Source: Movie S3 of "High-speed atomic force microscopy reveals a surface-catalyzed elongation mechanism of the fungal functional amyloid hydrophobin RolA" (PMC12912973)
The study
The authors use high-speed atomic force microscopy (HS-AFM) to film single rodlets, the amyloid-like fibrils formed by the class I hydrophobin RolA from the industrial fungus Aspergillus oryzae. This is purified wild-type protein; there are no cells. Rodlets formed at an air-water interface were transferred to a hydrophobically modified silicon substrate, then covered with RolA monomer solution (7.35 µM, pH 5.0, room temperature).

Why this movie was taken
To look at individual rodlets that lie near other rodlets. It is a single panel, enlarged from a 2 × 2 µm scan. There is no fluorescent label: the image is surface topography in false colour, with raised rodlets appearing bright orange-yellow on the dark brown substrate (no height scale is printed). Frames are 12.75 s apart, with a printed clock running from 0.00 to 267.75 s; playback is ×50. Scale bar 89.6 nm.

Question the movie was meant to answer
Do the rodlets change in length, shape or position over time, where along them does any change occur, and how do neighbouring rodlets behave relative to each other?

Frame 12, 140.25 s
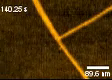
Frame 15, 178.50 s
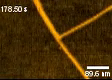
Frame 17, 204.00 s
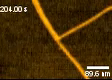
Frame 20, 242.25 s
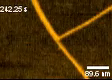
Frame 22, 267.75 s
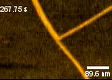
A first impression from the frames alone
A growing rodlet tip stops on meeting a crosswise rodlet and stays stopped without shrinking, crossing or displacing it. Seen: the notch between tip and junction closes at frame 12. The longer rodlet beyond the junction then stays single-width through frame 22, about 127 s, and the shorter rodlet stays attached. Earlier growth in view would have added tens of nanometres. Inference: the crosswise flank probably leaves incoming monomers no space to dock and refold, so collisions would fix patch boundaries in a rodlet layer. The same rule could explain why the shorter rodlet's joined end never crosses. The stop coincides with contact, but free tips of this assembly also pause, so its duration alone is weak proof.

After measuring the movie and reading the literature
Growing protein fibril halts against a crosswise fibril
A protein fibril growing along a neighbour stopped where a third fibril stood in its way and was still stopped 25 minutes later, but free fibril ends also pause for minutes and the authors already state that collisions end growth.

RolA rodlets are stiff protein fibrils that lengthen at both ends on a surface. In Movie S3 a second rodlet grows along the flank of a long one, towards a corner where a third rodlet butts against that flank. Does its tip stop there, and is the crosswise rodlet the reason?

What cannot be tested comes first. No obstacle was removed under control, no calibrated height exists at the contact, and one field holds too few collisions for stop statistics. The one dwell comparison possible was weak: all 7 free tips tracked also stalled for more than 127 s, one for 1,020 s. The stop within Movie S3 alone therefore proves little.

The stop itself is real. The edge of the doubled part moves inward and merges with the junction in frame 12, with a narrow rodlet beyond it through frame 22. Movie S3 is a crop of Movie S1. There the tip covers about 100 nm in 76.5 s before contact, then stays at the junction until the film ends, about 1,517 s later. The junction is slightly brighter than the doubled part in late frames, so slight overlap is not excluded.

Physical obstruction is the likeliest cause for this tip, at about 75%. Of 7 crosswise contacts in S1, 4 are clear lasting stops, 1 is ambiguous and 2 look like passages. Two of the four stops outlast every free stall; the other two do not. The far end of the same assembly keeps growing, which argues against protein shortage. Lack of room to dock or refold, and patch boundaries fixed by collision, are untested. The shorter rodlet was already joined in the earliest S1 frames examined, so how its end stopped was not seen.

A universal rule is not supported. At one crowded junction, stubs appear beyond crossing rodlets at frames 110-119 and lengthen; tips may have crossed, new rodlets nucleated, or hidden ones emerged. In a nearby tip-to-tip contact one tip later grew on.

The source paper already knows the main point. Its Results say contact with a neighbour prevents further elongation, and its Methods that data were used only up to a collision. Fig. 3 shows this very tip reaching the junction at 306.0 s, and the simulation fills only empty cells. Post-collision dwell and crossings are absent from the text and tables read. My search of open papers found no closer report. The observation is sound but already stated, so I score it low.

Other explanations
1. Ordinary spontaneous pause that happens to fall at contact, about 17%. For: free tips stall 229.5-1,020 s, 7 of 7. Against: coincidence with contact, about 1,517 s duration, other contacts alike.
2. Tip partly climbs onto, or passes under, the branch and stops there or continues unseen, about 4%. For: junction green signal slightly above the doubled part. Against: no second layer beyond the junction to frame 144.
3. Monomer depletion or general slowdown, about 2%. For: several free ends slow late. Against: other tips continue to the end.
4. Drift, tracking or display artefact, about 2%. Against: visible in raw frames, in Fig. 3 and in S1.
Separate from these, a universal no-crossing rule is not supported: 2 of 7 contacts look like passages. Stubs appear beyond crossing rodlets (left stub from frames 110-113, upper-left stub from frame 116) and lengthen. Crossing, nucleation at the contact and emergence of a hidden bundle member cannot be separated.

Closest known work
PMC12912973 (source; opened) is the nearest: same protein, same tip, same statement that collision stops elongation. Left as new: only the post-contact duration (about 1,517 s) and two apparent passages at a crowded junction.
PMC10100569 (passages opened): stop-and-go growth of PrP fibrils with stalls attributed to misbound monomers; collision not discussed in passages read.
PMC2951901 (passages opened): HS-AFM of lithostathine protofibril growth; no collision stop in passages read.
PMC11476711 (passage opened): Abeta25-35 fibrils on mica; no collision stop in passage read.
PMC13139150 (search abstract only): RolA amorphous film to rodlet film.

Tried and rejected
Stall duration as proof: rejected, 7 of 7 free tips stalled over 127 s. Contact-tip stall lengths printed in a check saturate at the drawn path length or obstacle, so contact stops were judged by eye from kymographs and frames. E2 as a natural obstacle-removal test: a bright fragment beside it disappears around frames 32-42 and the tip barely advances next to another rodlet; ambiguous. Tip-to-tip contact at frames 84-90: the descending rodlet stops, but the lower rodlet's tip grows on from about frame 91, so contact is not always final. E4's late far-side stub is not collinear with the stopped rodlet and was not counted as crossing, a judgement by eye. Two paths in a check (long mid, S2 lower) missed their rodlets or were uninformative and were dropped.

